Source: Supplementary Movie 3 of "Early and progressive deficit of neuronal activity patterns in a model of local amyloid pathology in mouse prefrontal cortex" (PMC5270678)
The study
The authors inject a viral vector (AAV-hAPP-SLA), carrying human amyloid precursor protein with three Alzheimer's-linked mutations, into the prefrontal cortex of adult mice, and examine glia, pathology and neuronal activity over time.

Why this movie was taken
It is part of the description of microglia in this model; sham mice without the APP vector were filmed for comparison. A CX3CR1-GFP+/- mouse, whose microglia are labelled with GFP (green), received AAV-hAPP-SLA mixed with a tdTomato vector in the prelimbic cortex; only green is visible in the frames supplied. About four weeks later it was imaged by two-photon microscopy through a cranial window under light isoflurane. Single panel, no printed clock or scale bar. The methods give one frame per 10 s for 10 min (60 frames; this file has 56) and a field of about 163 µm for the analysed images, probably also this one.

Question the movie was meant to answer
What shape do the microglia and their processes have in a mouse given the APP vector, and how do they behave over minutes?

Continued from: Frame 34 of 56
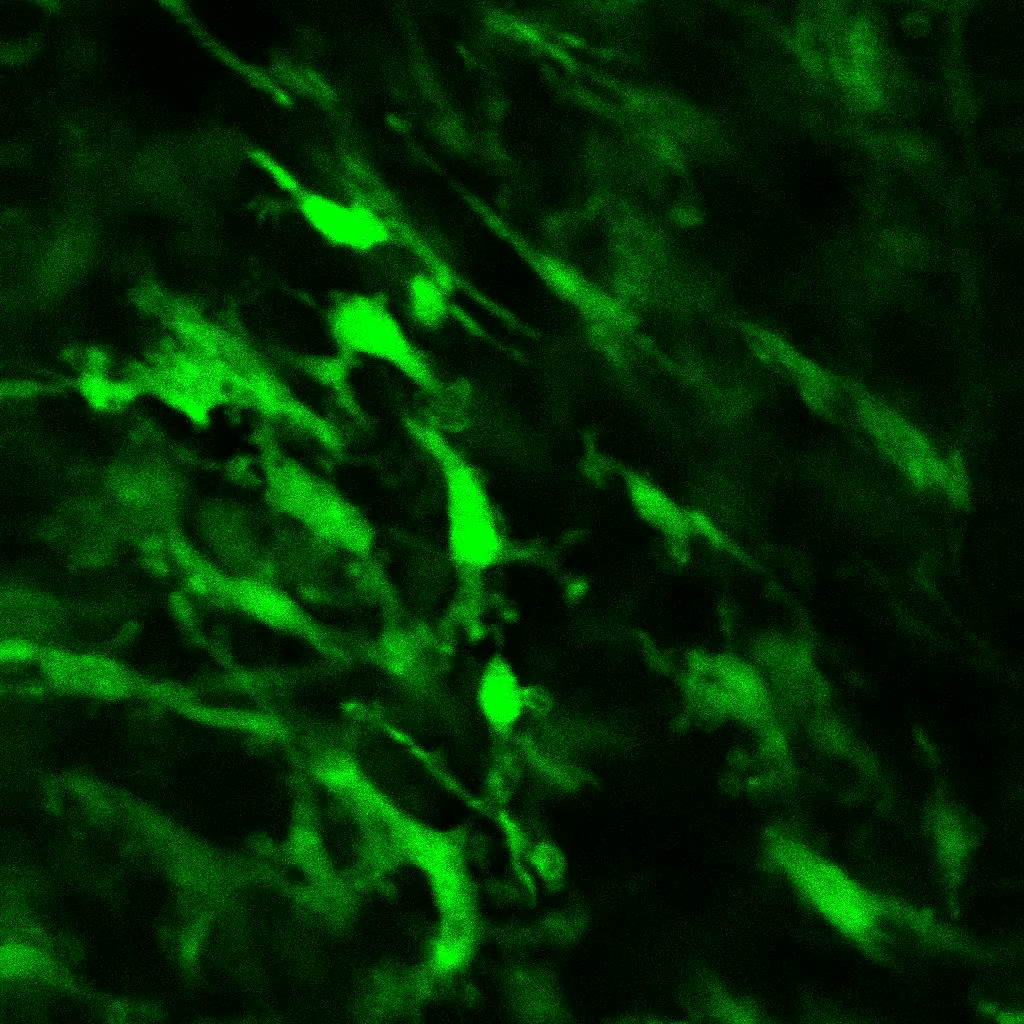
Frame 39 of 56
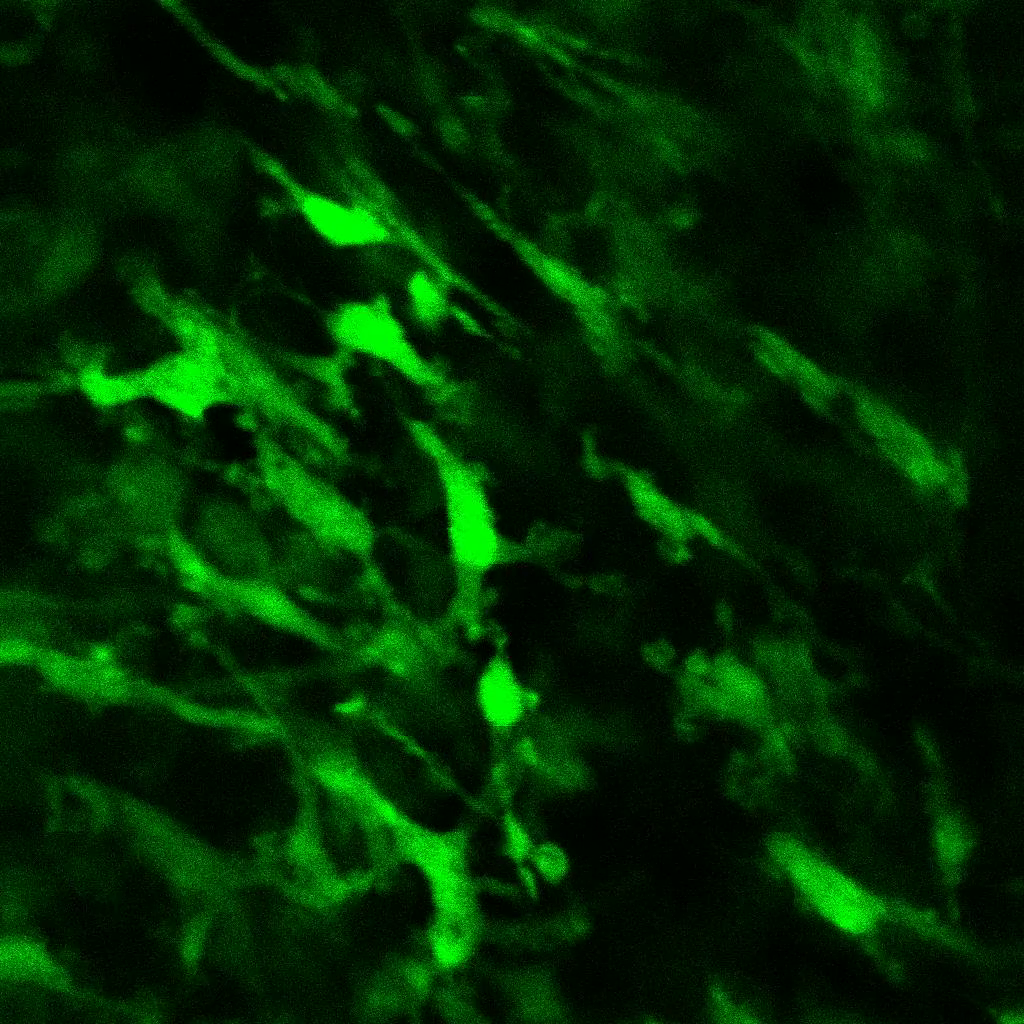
The microglia now collapse many of the rounded lobes they had just raised, while other sites extend, so the lobed phase was brief and the cells are not held in step. The large cell's neighbour keeps its thin-walled cluster, slowly fading, for about 40 s before it flattens to a dim stub. The upright cell inflates a hollow fold on its flank within 10–20 s and loses it almost as fast, and the spindle-shaped cell reduces its side lobe to a small knob. This fits ruffles falling back as local actin disassembles; any fluid uptake remains unseen.

The clearest advance is on the upright cell's side arm. Its compact lower tip opens into a hollow end and pushes outward, from about 15 to about 20 µm from the soma within 20–30 s, while the upper fork broadens into a pale, lobed fan. One arm thus carries a ruffle and an extending tip together, although the faint link between tip and base may lie partly out of focus.

The branched cell rounds its tapered left process into a knob. Near the lower end of the thick curved process, a dark centre that was faint from the start now stands out, a possible vacuole. The ring at the process junction keeps its round outline although its centre fills again, so focus may explain the flicker. Somata and rod-like trunks stay anchored.

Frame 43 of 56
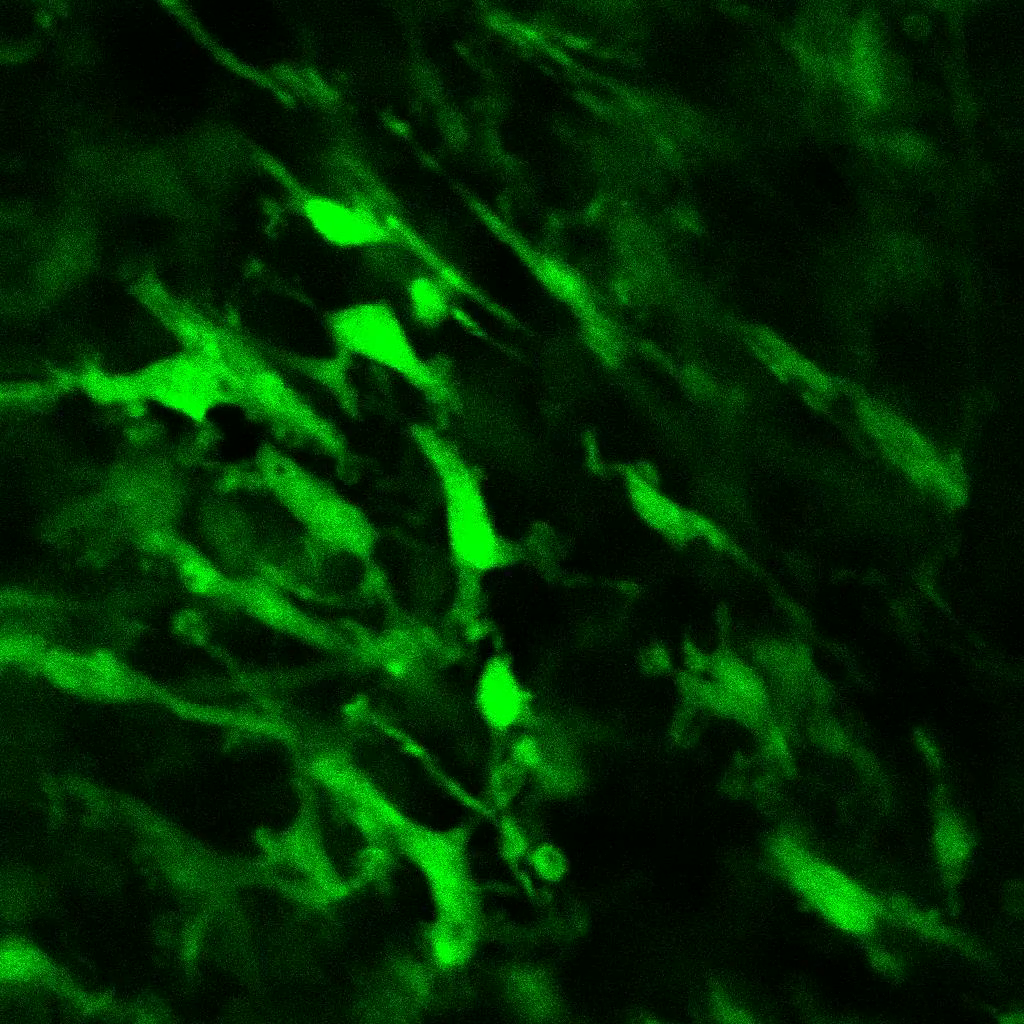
The microglia surround a rounded dark space while their tips keep cycling. Below the elongated cell, a dark circle about 7 µm across, on the assumed field size, sharpens 20–30 s into the interval, as a short streak beside the neighbouring process lengthens into a thin arm curving under it. This could be a phagocytic cup or wrapping of an unlabelled cell, but it isn't visibly closing, and a small focal shift could also expose an existing gap.

The upright cell turns the hollow tip of its side arm into a thin, nearly straight process, now joined to the base and reaching about 22 µm from the soma, roughly twice its initial reach, while the fan beside it contracts. This is sustained extension rather than another brief ruffle. The thin process near the dark circle opens its end into a ring, and the large cell turns its lobed outer knob back into spikes, again showing alternating ruffled and filopodial states. The spindle-shaped cell keeps the hollow profile seen on its lower process since the second minute, now with a bright bead beside it.

Small dark spots hold their positions in the large and elongated cells, strengthening the vacuole reading. The ring at the process junction is hollow again. Somata remain anchored.

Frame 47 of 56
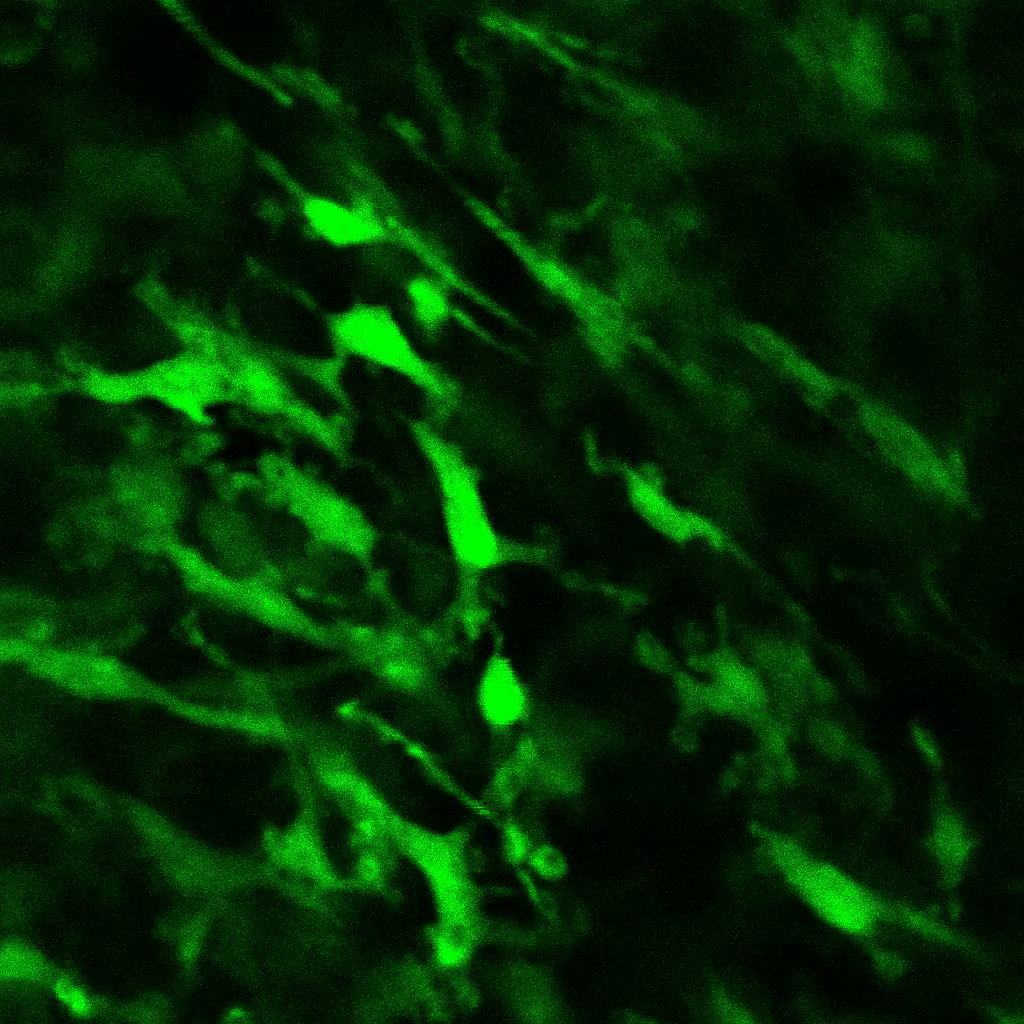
The microglia are pushing membrane into the dark space between the large and elongated cells. On the space's outer side, a rounded lobe fills out over the first 20–30 s. In the last 10 s the large cell's lower border frays into the gap and the elongated cell's near end grows curled, hooked folds, narrowing the space from several sides. This fits ruffling against an unlabelled object or fluid-filled gap; a small focal shift may add to the abrupt final step.

The circle below the elongated cell goes the other way: its outline blurs and the thin arm under it breaks into short pieces. This weakens my phagocytic-cup reading, since nothing closed inward. The ring on the nearby thin process collapses to a hooked tip within about 30 s. The upright cell's fan shrinks, but its thin arm keeps lengthening, to about 24 µm, so tip extension and withdrawal of the broad ruffle go on side by side.

In contrast, the dark spot in the elongated cell, the dark centre at the end of the thick curved process and the junction ring all persist, favouring vacuoles or held cargo. Somata stay anchored.

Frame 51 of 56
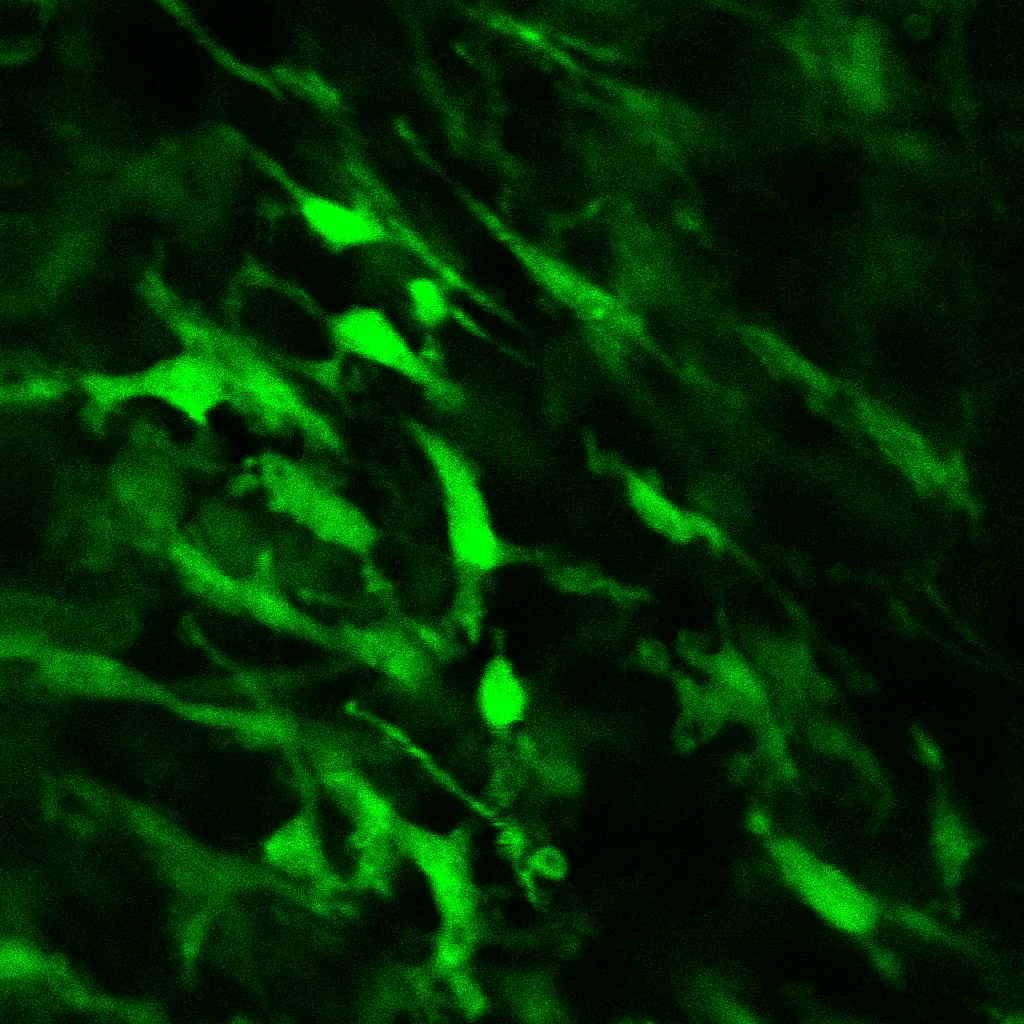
The microglia withdraw much of the membrane they had just pushed into the dark space, so that advance was a brief ruffle rather than the start of engulfment. The large cell's frayed lower border persists for about 20 s, then clears to a smoother edge, while the elongated cell's hooked folds shrink but remain. The large cell also replaces the upward spikes at its outer end with a foot that curls downward over the last 20–30 s, showing that protrusive activity moves around its edge.

Below, the thick process sends a short spur up beside the dark circle over 20–30 s, and the thin arm under the circle becomes continuous again. Partial wrapping remains possible, but the space is not closing.

The upright cell's side arm reaches its greatest length, about 25 µm from the soma, 20–30 s into the interval and thickens along its course. It has kept its tip for about two minutes while lobes came and went, reviving my idea of a lasting arm, perhaps stabilised or guided by an unlabelled surface. The thick curved process extends a foot past its persistent dark centre, and the junction ring endures. Somata stay anchored.

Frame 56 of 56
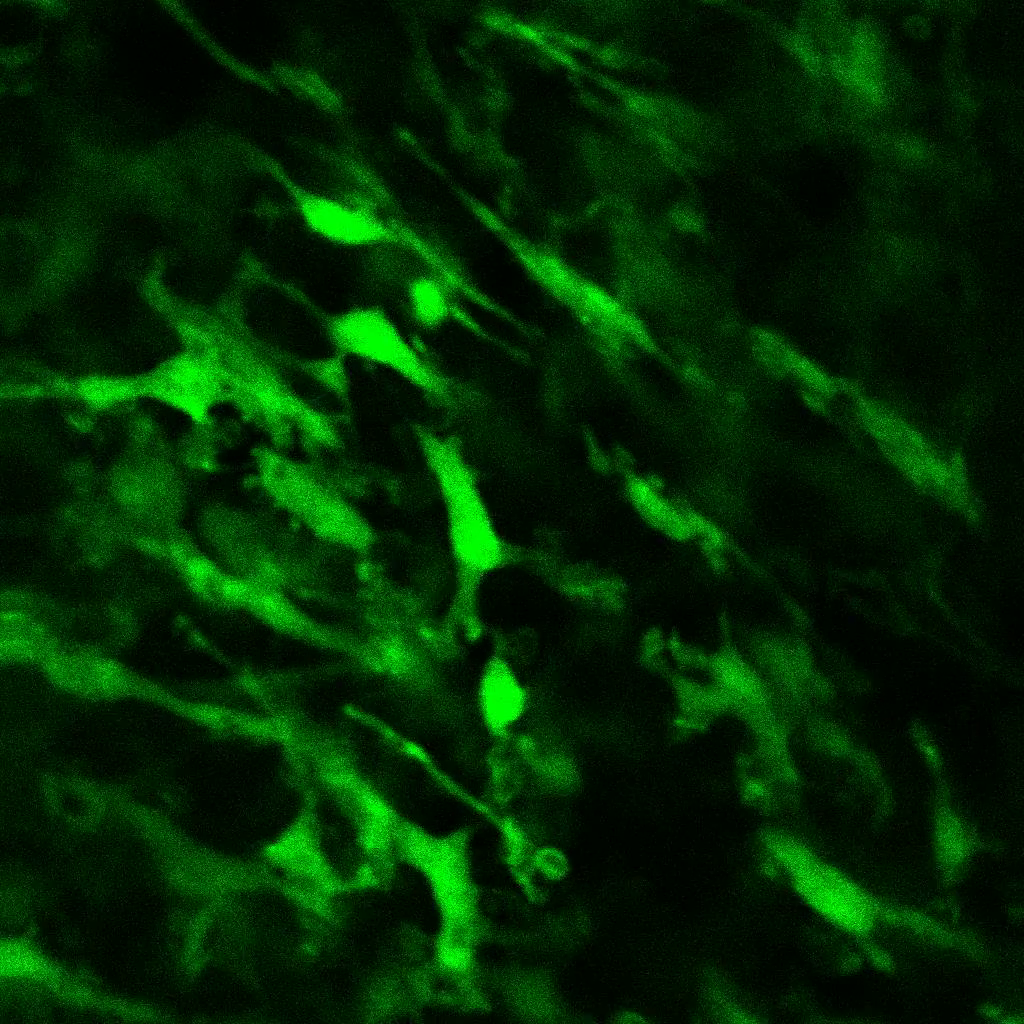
The microglia end the film as they began, with anchored somata and restless edges. The spindle-shaped cell inflates a thin-walled, hollow lobe about 5–6 µm across from its upper tip into the dark space beneath the upright cell, starting about 20 s in and lasting to the end. The large cell's downward foot persists for about 30 s, then breaks into an arched strand and a small knob, as the spur beside the dark circle fades and the lower right cell remodels its apical end. The circle never closes, so these changes give no support to wrapping.

Other sites are active too: the branched cell opens its left knob into loops, and the elongated cell's lower foot becomes a lacy mesh in the last 10–20 s, probably renewed ruffling. The upright cell's side arm survives but shortens to about 21 µm and grows a lobed end. The thick curved process keeps its dark centre and the junction ring endures, so both still fit vacuoles or held cargo.

Overall, these thickened, partly rod-like microglia remodel locally without migrating or visibly completing engulfment. The sham mouse keeps fine arbors, but separating APP from injection or vector expression needs a mouse given a control vector.

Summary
Microglia normally survey cortex with fine, motile processes on a fixed soma. Here, CX3CR1-GFP cells, mostly microglia although some could be blood-derived, have thick bodies and stout trunks, and many lie parallel like rod microglia. Over about 9 min (times assume 10 s per frame), somata and main trunks stay anchored while edges and tips remodel. By 50 s, tips gather into knobs and rings collapse; by 1 min 40 s, some have rounded and hollowed again. A bridge built beneath one cell by 4 min has parted by 4 min 40 s, as the large cell raises spikes. By 5 min 30 s, several cells form hollow lobes, one from the site of a straight spike, and most flatten by 6 min 20 s. Near 7 min 40 s, membrane pushes into a dark space, but much of it withdraws by 8 min 20 s. The sustained exception is the upright cell's side arm, which grows from about 12 µm at the start to about 25 µm near 8 min and ends at about 21 µm. Local actin assembly and collapse probably drive this turnover, perhaps for sampling or fluid uptake. No cell migrates or visibly completes engulfment.

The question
The movie largely answers the descriptive question. For shape, frames 1, 16 and 56 show thickened, often elongated microglia with few stout processes ending in knobs, rings or lobes. The sham movie shows small somata with fine arbors, with labelled profiles about 1.3 µm wide at the median against 2 µm here, if the scales match. The authors call the APP-exposed cells amoeboid; in this field many are elongated instead. For behaviour, somata are fixed and tips change repeatedly, and edge motility is not lost: labelled area changes by about 0.4 µm per µm of edge in 50 s, against about 0.35 in the sham. This is one movie of each, so the small difference means little. The movie cannot show that APP causes the altered shape, because injection or vector expression could contribute and the sham lacked the APP vector. Slow focal drift and single-plane imaging also limit claims about process length, contact and engulfment.

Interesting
1. A ring about 5 µm across stays at a process junction from frame 1 to 56, although its centre sometimes fills. Smaller dark spots also last in the large cell and at the end of the thick curved process. They could be vacuoles or held cargo, and the ring could be a stable cup. I am confident they persist, but unsure what they are. Z-stacks with lysosome, amyloid and neurite labels would test this.

2. Edges switch between spikes and hollow lobes within tens of seconds (frames 29, 34, 43); on the spindle-shaped cell a 6 µm spike is replaced by a lobe at the same site in about 20 s. This suggests filopodia giving way to macropinocytic ruffles. The switching is fairly secure; uptake is a guess. An actin reporter, fluorescent dextran and macropinocytosis inhibitors would test it.

3. The upright cell's arm doubles its reach while neighbouring protrusions collapse, so some tips seem to be stabilised. It could be following an axon or vessel, or seeking a target. The growth is clear, although part may reflect the arm entering the focal plane. Vessel, axon and amyloid labels with fast z-stacks would separate these.

